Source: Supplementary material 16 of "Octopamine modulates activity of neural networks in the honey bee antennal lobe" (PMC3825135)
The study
The authors image calcium in olfactory projection neurons of living, harnessed forager honey bees (Apis mellifera carnica), recording odour responses and background activity before, during and after bathing the brain in octopamine (1 mM, 10 mM, then saline wash).

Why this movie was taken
It appears to belong to a set of odour-response examples covering the four treatment stages. The file has no label; from file order it may be 2-heptanone during wash, but odour and stage are unsure. Projection neurons of the right antennal lobe were backfilled with the calcium dye Fura2-dextran. The coloured patches appear to be glomeruli identified by image analysis, on black. Colour is probably false-coded calcium signal (340/380 nm ratio change), with dark blue low and warmer colours higher; no colour scale is shown. Odour responses were recorded at 5 Hz, with 30 frames before a 2 s odour pulse; whether movie frames match recorded frames one to one is not stated. No clock or scale bar.

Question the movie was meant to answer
Does the calcium signal change during the recording, and if so in which glomeruli, when, in which direction and for how long?

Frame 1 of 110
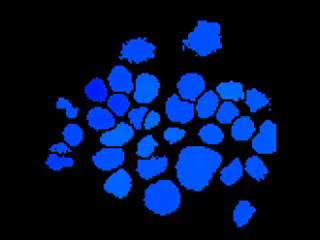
Each patch is probably one glomerulus of the bee's right antennal lobe, the first relay for smell, with about thirty of the roughly 160 in the lobe in view. In a glomerulus, axons of olfactory receptor neurons, generally those sharing a receptor type, synapse onto projection neurons and local interneurons. Projection neurons carry the result to the mushroom bodies and lateral horn, while largely inhibitory local neurons shape it across glomeruli. Only the projection neurons hold Fura2-dextran, so the signal reports calcium in their dendrites, a slow proxy for synaptic drive and spiking, and not the receptor input itself.

An odour normally excites a particular set of glomeruli and may inhibit others. Octopamine, known from other work to signal arousal and reward in bees, could alter that pattern or the background activity; this recording may come from the wash, after the drug.

The projection neurons now appear to be at rest: no glomerulus stands out as strongly active. Each glomerulus is probably shown as a change from its own average before the odour, a usual step in such work (PMC3817809), so the even level does not mean equal resting calcium. Small differences exist, with one glomerulus at the lobe's edge lowest and several scattered ones slightly higher. These probably reflect ongoing spontaneous activity, which bee projection neurons show without odour, or measurement noise; one frame cannot separate them.

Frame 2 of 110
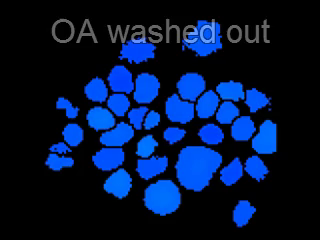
The projection neurons still look at rest, and the recording is now confirmed as the wash: the caption reads "OA washed out", settling what the first note left open. With the drug rinsed away, octopamine receptors should be losing their ligand. In other work on bees, the receptor AmOA1 was found in inhibitory local neurons of the lobe. Second-messenger effects could outlast the drug, so washed does not necessarily mean fully recovered.

Calcium shifts slightly, in different directions in different glomeruli. The edge glomerulus that was lowest has risen to its neighbours' level in one frame, so its low value was not a lasting state. A nearby glomerulus and the large round one at the opposite edge also rise a little, while two central glomeruli dip. Such mixed changes argue against a uniform lamp drift or a lobe-wide response. They are probably background synaptic activity or noise, too small to count as an odour response.

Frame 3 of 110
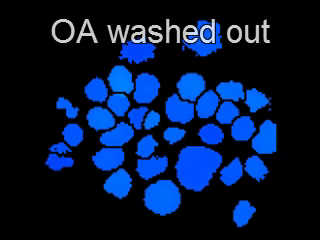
The projection neurons remain in background activity, with no sign of an odour response, and their glomeruli keep fluctuating separately. The clearest rise is in a glomerulus near the lobe margin, which goes from among the lowest to among the highest in one frame. A round glomerulus and a small central one also rise, while the largest glomerulus and a small one at another margin fall slightly.

Glomeruli touching the round one barely change, so scattered light or brain movement is an unlikely cause. Each glomerulus has its own receptor input and projection neurons, so spontaneous receptor firing or local inhibition could move one without its neighbours. Noise could do the same. A real calcium transient should decay over several frames, because calcium clearance and dye binding slow its fall; noise would probably reverse at once. No rise here has yet lasted long enough to decide.

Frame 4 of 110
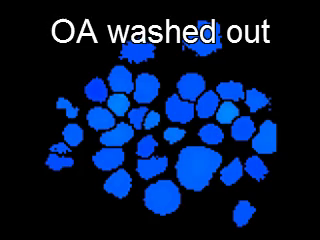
The projection neurons are still in background activity, and two of the three rises noted last time fail the persistence test. The glomerulus near the lobe margin and the round one both drop back within one frame. That is faster than a dye-reported calcium transient should decay if frames are about 0.2 s apart, so those rises were probably noise. The small central glomerulus stays slightly raised, making it a better candidate for a brief spontaneous burst, though two frames are thin evidence.

New small rises appear in the glomerulus touching the margin one, in another on the opposite side of the lobe, and in the largest glomerulus, while several others dip. Local inhibition could make the touching pair move oppositely, but one exchange could be chance. Photon noise should average down in the largest glomerulus, so its rise may be more meaningful if it lasts. No coordinated odour response has begun.

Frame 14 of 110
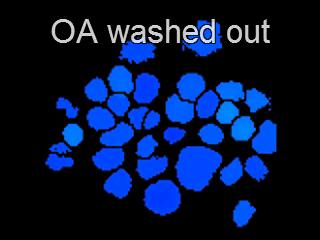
The projection neurons stay in background activity, and no odour response has begun. If movie and recorded frames match, the odour pulse is still over three seconds away. The largest glomerulus quickly loses its rise, so the hope that it marked a lasting change fails.

The strongest rise so far comes in an oval glomerulus of the upper cluster at frame 12. Its calcium is back at baseline by frame 13, while most of its neighbours never rose with it; such a fast fall fits noise better than a very short burst. Further along the cluster, toward the edge of the imaged field, another glomerulus is raised at frames 12 and 14 but drops most of the way back between them, so it does not show the smooth tail that slow calcium clearance would leave. The glomerulus between these two now jumps from low to the highest of all, and two small ones beside it are slightly raised, perhaps through shared local-circuit input or scattered light. A lone glomerulus on the opposite margin is raised too, so chance clustering remains possible.

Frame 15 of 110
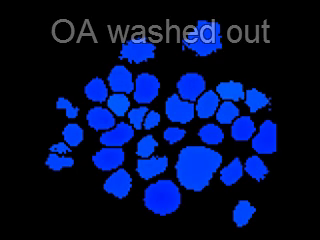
The projection neurons remain in background activity, and the glomeruli raised last frame subside together. Calcium in the raised glomerulus near the edge of the imaged field falls within one frame to among the lowest in the lobe. Slow calcium clearance should leave a tail, so noise is at least as likely as a spontaneous burst, though inhibition following a burst cannot be excluded.

The neighbour that was highest returns to the common level and two smaller ones fall less, staying slightly above most glomeruli. The lone raised glomerulus on the opposite margin drops too, weakening the idea of a lasting local-circuit cluster.

Most other glomeruli hold or dip as well, taking the lobe's average to its lowest so far, and only one, on the far side from the upper cluster, rises clearly. Such a common dip might reflect a shared fluctuation between the two excitation measurements more than a lobe-wide loss of drive. No odour response is visible.

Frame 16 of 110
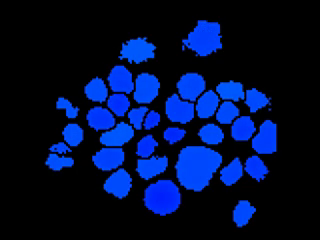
The projection neurons continue their background activity. Several glomeruli that dipped last frame recover at once, including the upper round one and the one above the largest glomerulus. A one-frame dip and rebound is quick for dendritic calcium, so it fits measurement noise better than inhibition. An elongated glomerulus on the far side from the upper cluster rises most, but persistence is untested.

The recovery is not shared. One glomerulus near that elongated one falls from the highest group to among the lowest, and three small central ones fall too. One of these nearly touches a partner that hardly changes, which argues against scattered light or brain movement. Local inhibition could produce such opposite shifts. Size alone does not explain the flicker, because two of the smallest glomeruli are among the steadiest.

The largest glomerulus sits close to its usual level, while the round one at the lobe's edge remains lowest. The caption disappears without any coordinated calcium rise, so no odour response has begun.

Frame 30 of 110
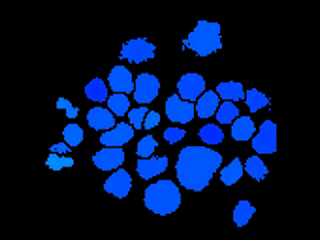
The projection neurons remain in background activity, and if movie and recorded frames match, this is the last frame before the odour. No lobe-wide calcium rise has begun.

No slower change passes the persistence test convincingly. The smaller member of the touching central pair sits slightly high from frames 27 to 30, after dipping at frame 26, while its partner barely changes. The glomerulus above the largest one falls sharply by frame 28, rebounds at frame 29 and drops again now, so inhibition is not holding it down. The deepest dip, in the upper-cluster glomerulus near the edge of the imaged field, comes at frame 19 and is gone one frame later. The glomerulus beside the largest one comes closest to a real transient: it peaks at frame 25, is still raised at frame 26 and is back by frame 27. So far a glomerulus's level has said almost nothing about its level one frame later, which fits measurement noise better than dye-reported calcium, though weak bursts could hide in it.

The round edge glomerulus rejoins the others by frame 18. Two small glomeruli at one lobe margin are raised in this frame, too recently to call an odour response.

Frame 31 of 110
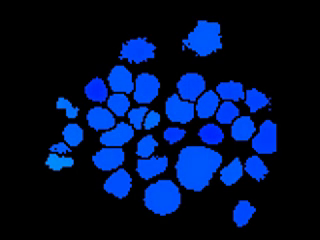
The projection neurons show no detectable calcium change over this interval, so no odour response is visible yet. Every glomerulus keeps its level, including the two raised small ones at the lobe margin and the low one above the largest glomerulus.

This sameness is itself unusual, because neighbouring frames earlier flickered in many glomeruli. Background spiking and photon noise are unlikely to fall silent everywhere at once, so the movie has probably repeated a recorded image here. If so, the margin pair's staying raised is no evidence of a lasting calcium rise, and my placing of the odour onset just after frame 30 is less secure, since movie and recorded frames would not match one to one.

Even if the odour has just been switched on, the lack of response would be unsurprising: the odour must reach the antenna, drive the receptor neurons and excite the projection neurons before dendritic calcium climbs.

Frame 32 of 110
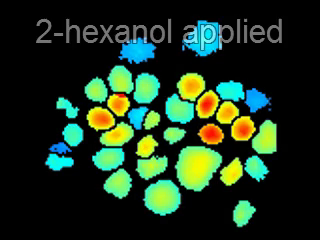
The projection neurons are now responding to odour: dendritic calcium jumps in every glomerulus within one frame, far beyond any earlier flicker, as the caption "2-hexanol applied" appears. This makes the odour 2-hexanol and restores confidence in an onset close to frame 30. The pattern closely matches this bee's 2-hexanol responses before octopamine and during the higher dose.

The rise is graded. Calcium climbs most in two groups of glomeruli on opposite sides of the view, including the oval one and the one above the largest glomerulus, whose low reading just before did not prevent strong excitation. Receptor neurons tuned to 2-hexanol probably drive these groups directly. The largest glomerulus rises moderately, while a marginal one beyond the upper cluster and a small one at the opposite margin rise least, by about a seventh or less of the strongest response.

In the touching central pair, the smaller member rises clearly and its partner little, so scattered light alone cannot explain the breadth. It may still inflate weak responses. No glomerulus falls, though local inhibition could be limiting the weakest.

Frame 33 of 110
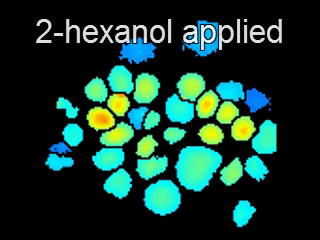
The projection neurons are still responding to 2-hexanol, but calcium has already fallen from its first peak in nearly every glomerulus. The two strongly driven groups remain highest. They decline unequally: the glomerulus above the largest one loses over a third of its rise and the oval one over a quarter, while the strongest member of the opposite group loses only a tenth. One glomerulus bordering that opposite group even rises, probably through slower receptor input, since excitatory local neurons have not been demonstrated in bees (PMC11377060).

Bee projection neurons often fire hardest at odour onset, then receptor adaptation and local inhibition rein them in. Such inhibition could sharpen the pattern here, though only partly: the largest glomerulus loses under half of its rise and the smaller central one about a third. Such a fast fall is hard to square with slow calcium clearance, and weak responders drop too. A chance fluctuation in the ratio is an unlikely cause, because the same sharp first peak opens this bee's other 2-hexanol responses. Something tied to onset, such as a response to the air pulse itself, which bee projection neurons can show (PMC8691435), could still add to the first frame.

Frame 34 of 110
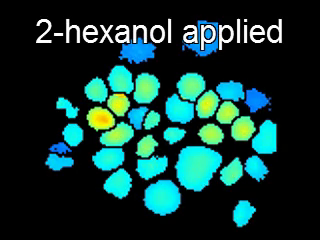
The projection neurons keep responding to 2-hexanol, but calcium falls for a second frame, and the two strongly driven groups now separate. The oval glomerulus, the one above the largest glomerulus and their active neighbours all drop clearly. The strongest member of the opposite group falls only a little and is now plainly the highest in view. The largest glomerulus sinks further toward its pre-odour level, whereas the touching central pair and the lowest marginal glomeruli hardly change.

If movie and recorded frames match, the odour is still on, so this is probably adaptation of receptor input plus local inhibition, with one group receiving more sustained drive or less inhibition. Different clearance of calcium could also separate them.

A decline continuing over two frames fits a phasic response. A shared component remains possible, because many weak responders are falling too.

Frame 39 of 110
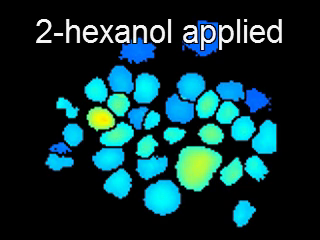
The projection neurons now change their activity pattern during the odour response: those in the largest glomerulus start a second, delayed calcium rise while the upper cluster keeps declining. Calcium there climbs around frames 36 to 37 and stays high through frame 39, clearly outlasting flicker, and it is now second only to the strongest glomerulus of the opposite group, which holds its level. The oval glomerulus and many upper ones fall further, fastest at first and then more gradually. The glomeruli beside and above the largest one join its rise briefly and by less, and about a third of the glomeruli simply hold level, so the lobe has left its common decline.

A new odour cannot explain this, since the caption still reports 2-hexanol. Slower receptor input or release from early local inhibition could drive the late rise; excitation through local neurons is less likely, because none has been shown in bees (PMC11377060). The largest glomerulus also rose late in this bee's 2-hexanol response before octopamine, so the rise is probably part of its response to this odour. Any suppression of the largest glomerulus by early inhibition was therefore temporary.

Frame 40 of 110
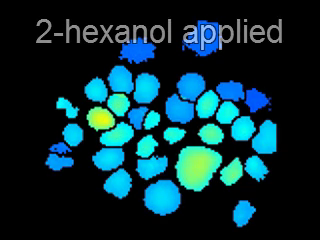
The projection neurons are still in the late phase of the 2-hexanol response, and the odour pulse is probably ending: the caption is fading after about ten frames, which matches a 2 s pulse at 5 Hz. Calcium falls a little in nearly three quarters of the glomeruli, including the round upper and lower ones and several at the margins. This continues a decline that began well before the caption faded, so adaptation and local inhibition explain it better than odour offset, though so widespread a one-frame step could include a shared ratio fluctuation.

The strongest glomerulus and the largest one slip about as much as the weaker ones. They remain the two highest, because this step costs them only about a tenth of their remaining rise, so the late rise is easing and not yet lost. Continued spiking or slow calcium clearance could each sustain them. A small glomerulus beside the largest one rises slightly, so scattered light is a poor explanation for its level. No distinct off-response is visible yet.

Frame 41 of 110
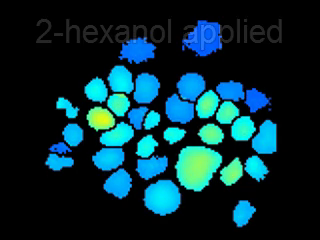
The projection neurons partly reverse their decline as the caption nearly disappears. Calcium rises together in a chain of three glomeruli: the oval one and the next two along the upper cluster. The glomerulus above the largest one edges up too. These belong to the group that 2-hexanol drove strongly at onset, so the change could be renewed excitation or release from local inhibition. It is probably early for an off-response, since the first rise appeared only at frame 32, and one frame cannot rule out noise.

The low-calcium glomeruli bordering the chain barely change, while two upper glomeruli of the opposite group rise and a third beside them falls. A uniform ratio shift therefore fits poorly, though scattered light could link the three in the chain. The strongest and largest glomeruli slip only slightly.

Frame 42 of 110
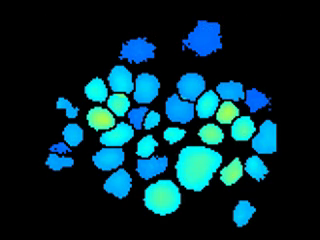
The projection neurons are now probably just past odour offset, with the caption gone after about 2 s, and their glomeruli move in opposite directions. Calcium drops clearly in the largest glomerulus, ending its late plateau, and by nearly as much in the strongest one, as expected if receptor drive is being lost. The large round glomerulus bordering the largest one rises by about as much instead. Release from local inhibition as the odour ends could cause this, but its persistence is untested. Such opposite changes in neighbours rule out scattered light or a shared ratio shift as the whole explanation.

In the upper cluster, the oval glomerulus loses its one-frame rise while the middle member climbs for a second frame, making renewed excitation more plausible there, and the third member edges up. My last note's coordinated chain of three therefore does not hold. The glomerulus above the largest one and the small one beside it hold their levels, so the lobe is not simply relaxing as one.

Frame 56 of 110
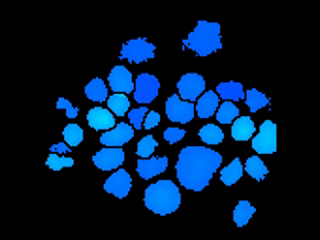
The projection neurons are now returning toward rest: with odour drive probably gone, calcium clearance outpaces entry and most glomeruli lose their response. The largest glomerulus falls steadily, steeply until about frame 49 and slowly afterwards, much as slow calcium clearance predicts. The round one beside it instead peaks at frame 43 and then declines over the next second, so its rise outlasts flicker. Release from inhibition at odour end remains a good explanation; other work in bees finds many projection-neuron responses that continue or change direction after odour (PMC11377060).

The decay is not uniform. In the upper cluster, the middle member climbs to a peak at frames 43 to 44, above its level late in the odour, and collapses by frame 47. Then two adjoining glomeruli of the opposite group rise together around frame 47; one fades quickly, while the other stays raised through frame 53. Rebound from local inhibition or a spontaneous burst could cause this, though scattered light or overlapping image areas may link the pair. The strongest odour responder was falling meanwhile, so a lobe-wide ratio shift is unlikely.

By frame 56 only modest elevations remain. The largest of them lie in the strongest responder and at the margins, so recovery to the pre-odour level is not complete.

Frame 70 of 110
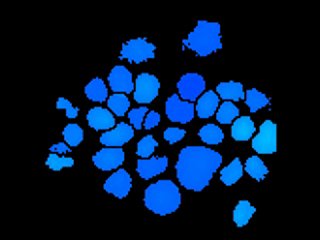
The projection neurons have settled into background activity, and no delayed odour response appears. Calcium in the largest glomerulus stays nearly flat, so the slow decay that followed its late rise has essentially finished and entry and clearance are balanced again. The balance is slightly higher than before the odour: on average every glomerulus remains a little raised, most clearly at the edge of the imaged field, through residual calcium, more background firing or ratio drift.

On top of this, glomeruli fluctuate separately. The one above the largest glomerulus rises at frame 61 and is back by frame 63, while the third member of the upper cluster dips and recovers. Local inhibition could oppose them, but such quick exchanges resemble the pre-odour flicker, where noise was just as likely. Two adjoining glomeruli across the lobe, raised at frame 56, subside, rise again around frame 65 and subside once more, perhaps through spontaneous bursts.

The round upper glomerulus looks low only by comparison: its calcium has returned closest to its pre-odour level and varies around it, so inhibition need not be holding it down. The glomerulus at the field's edge that was raised earlier dips and returns, so its elevation persists.

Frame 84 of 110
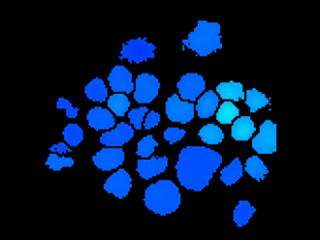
The projection neurons of the upper cluster become active together with their neighbours toward the edge of the imaged field, about eight seconds after odour offset at 5 Hz. Calcium there first flickers separately: the third member and the glomerulus at the field's edge, both above their pre-odour level since the odour, rise around frame 76 and drop back by frame 79. By frame 82 several neighbours rise together, and by frame 84 three adjoining ones are highest, while the field-edge one and the one above the largest are already falling. A marginal glomerulus that barely responded to 2-hexanol has risen with them.

The lateness and unequal timing suggest spontaneous bursts, perhaps linked by shared local-circuit input, more than a delayed odour response. Scattered light could inflate the cluster, although the oval glomerulus bordering it barely rises. Meanwhile calcium sinks slowly in the largest glomerulus, a lone marginal one below it and several across the lobe. Lateral inhibition could oppose these changes, but brain movement or drift remains possible, especially as the weak odour responder has joined.

The round upper glomerulus rises and falls repeatedly around its pre-odour level.

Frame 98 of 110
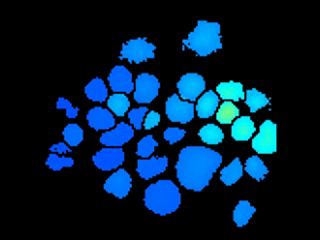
The projection neurons in the upper cluster and at the edge of the imaged field build up sustained activity instead of relaxing, about eleven seconds after odour offset at 5 Hz. Calcium there eases around frame 90, climbs from about frame 94 and steepens through frame 98 to well above background level. The field-edge glomerulus is raised again by frame 86, the oval one joins by frame 91, and the one above the largest follows by frame 96. My last note's idea of brief separate bursts therefore now looks too weak.

No caption marks a new odour, and several of these glomeruli responded strongly at odour onset. Reduced inhibition or shared spontaneous input could link them; recurrent local excitation is less likely, since excitatory local neurons have not been shown in bees (PMC11377060). Other work in bees finds that past odour patterns can reverberate in later spontaneous activity (PMC3817809), but this recording cannot test that.

The opposite group mostly stays low, so this is not a repeat of the full odour pattern. The two weakly odour-driven glomeruli at the nearby margins also climb, smoothly and with little flicker, which suits a slow tilt, drift or brain movement at least as well as spiking. The largest glomerulus rises only at the end.

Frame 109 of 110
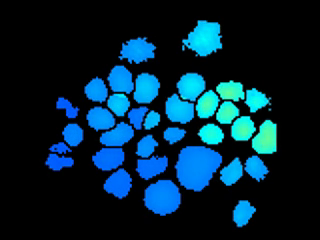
The projection neurons of the upper cluster and field edge stay active to the end of the recording, roughly thirteen seconds after odour offset at 5 Hz. Calcium jumps at frame 99 in most of the lobe, most in the upper cluster and field edge, and falls back just as widely at frame 100; so brief and shared a step fits a ratio fluctuation or movement better than spiking. From there calcium climbs again and ends close to the frame 99 level. The oval and field-edge glomeruli gain, while the middle member drops and then recovers. Elevation lasting over two seconds rules out frame noise, but not slow drift.

The rise also reaches beyond the cluster: the round upper glomerulus climbs until frame 107, then eases, the weak odour responders at the nearby margins keep climbing, and several upper members of the opposite group rise modestly. Across the lobe, a glomerulus's position predicts its late rise much better than its response to 2-hexanol did. The same side of the lobe also rose late in one other recording from this bee, but not in its 2-hexanol recordings before octopamine or during the higher dose. Spontaneous input or released inhibition remains possible, but brain movement or ratio drift fits this gradient at least as well.

The largest glomerulus dips and recovers, so its late rise did not hold. Bright strips where glomeruli adjoin are probably overlapping image areas, not dendritic hotspots.

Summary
In the bee antennal lobe, projection neurons collect receptor input within glomeruli, while local neurons shape their output. Their Fura2 signal reports dendritic calcium, a slow proxy for synaptic drive and spiking. Each glomerulus is probably shown relative to its own pre-odour average. Times assume that movie and recorded frames match at 5 Hz, apart from one repeated image at frame 31.

After octopamine washout, calcium only flickers through frame 31 (about 6 s), mostly as frame-to-frame noise. At frame 32, as 2-hexanol is applied, calcium jumps in every glomerulus, highest in two groups on opposite sides of the view. Most decline from frame 33, probably through receptor adaptation and local inhibition. The strongest glomerulus declines least, and the largest rises again around frames 36–37 (about 7 s). As the caption disappears at frame 42 (about 8 s), the largest and strongest fall, while the round one beside the largest and the middle member of the upper cluster rise for about a second. Most responses then decay, leaving small elevations by about frame 56 (11 s). From frame 82 (about 16 s), and more strongly from frame 94 (19 s), calcium climbs in the upper cluster and toward one edge of the imaged field and stays raised to the end.

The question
Yes: the calcium signal changes, and this movie answers the question partly. Frames 31–33 show a rapid odour response, upward in every glomerulus and highest in two groups. The rise falls to half in about 0.4–3 s and has mostly faded within 5 s, though on average every glomerulus stays slightly above its pre-odour level. A few glomeruli rise again late in the odour or at its end. Frames 94–109 show a second rise, graded across the lobe, which is still unresolved when the recording ends. I saw no odour-evoked fall below baseline, although another recording from this bee does show one in the round upper glomerulus. Exact amplitudes remain uncertain without a scale, resting calcium cannot be compared between glomeruli, and one recording cannot separate small events from noise or reveal octopamine's effect.

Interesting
First, the glomeruli toward one edge of the field rise together about 8–13 s after odour offset. Members that barely responded to 2-hexanol join, position predicts the rise better than odour response does, and the same side rose late in one other recording from this bee. It could be network-driven spontaneous activity, but brain movement or ratio drift suits the gradient at least as well. Confidence in a neural origin is low; separate 340 and 380 nm traces, motion tracking and odour-free controls would test it.

Second, the largest glomerulus gains a delayed rise during the odour, as it also did before octopamine. Release from inhibition or slow receptor input could explain it. I am confident of the rise, not its cause; repeated trials with GABA receptor blockers, alongside receptor-axon imaging, would help.

Third, the strongest glomerulus holds three quarters of its first rise late in the odour while the oval one keeps about a third. The oval one held most of its rise before octopamine and during the higher dose, so sustained and phasic are not fixed properties of these glomeruli. Lasting drug effects, drift in the preparation or trial-to-trial variation could each explain the change; repeated trials at every stage in several bees, with a saline-only series, would separate them.

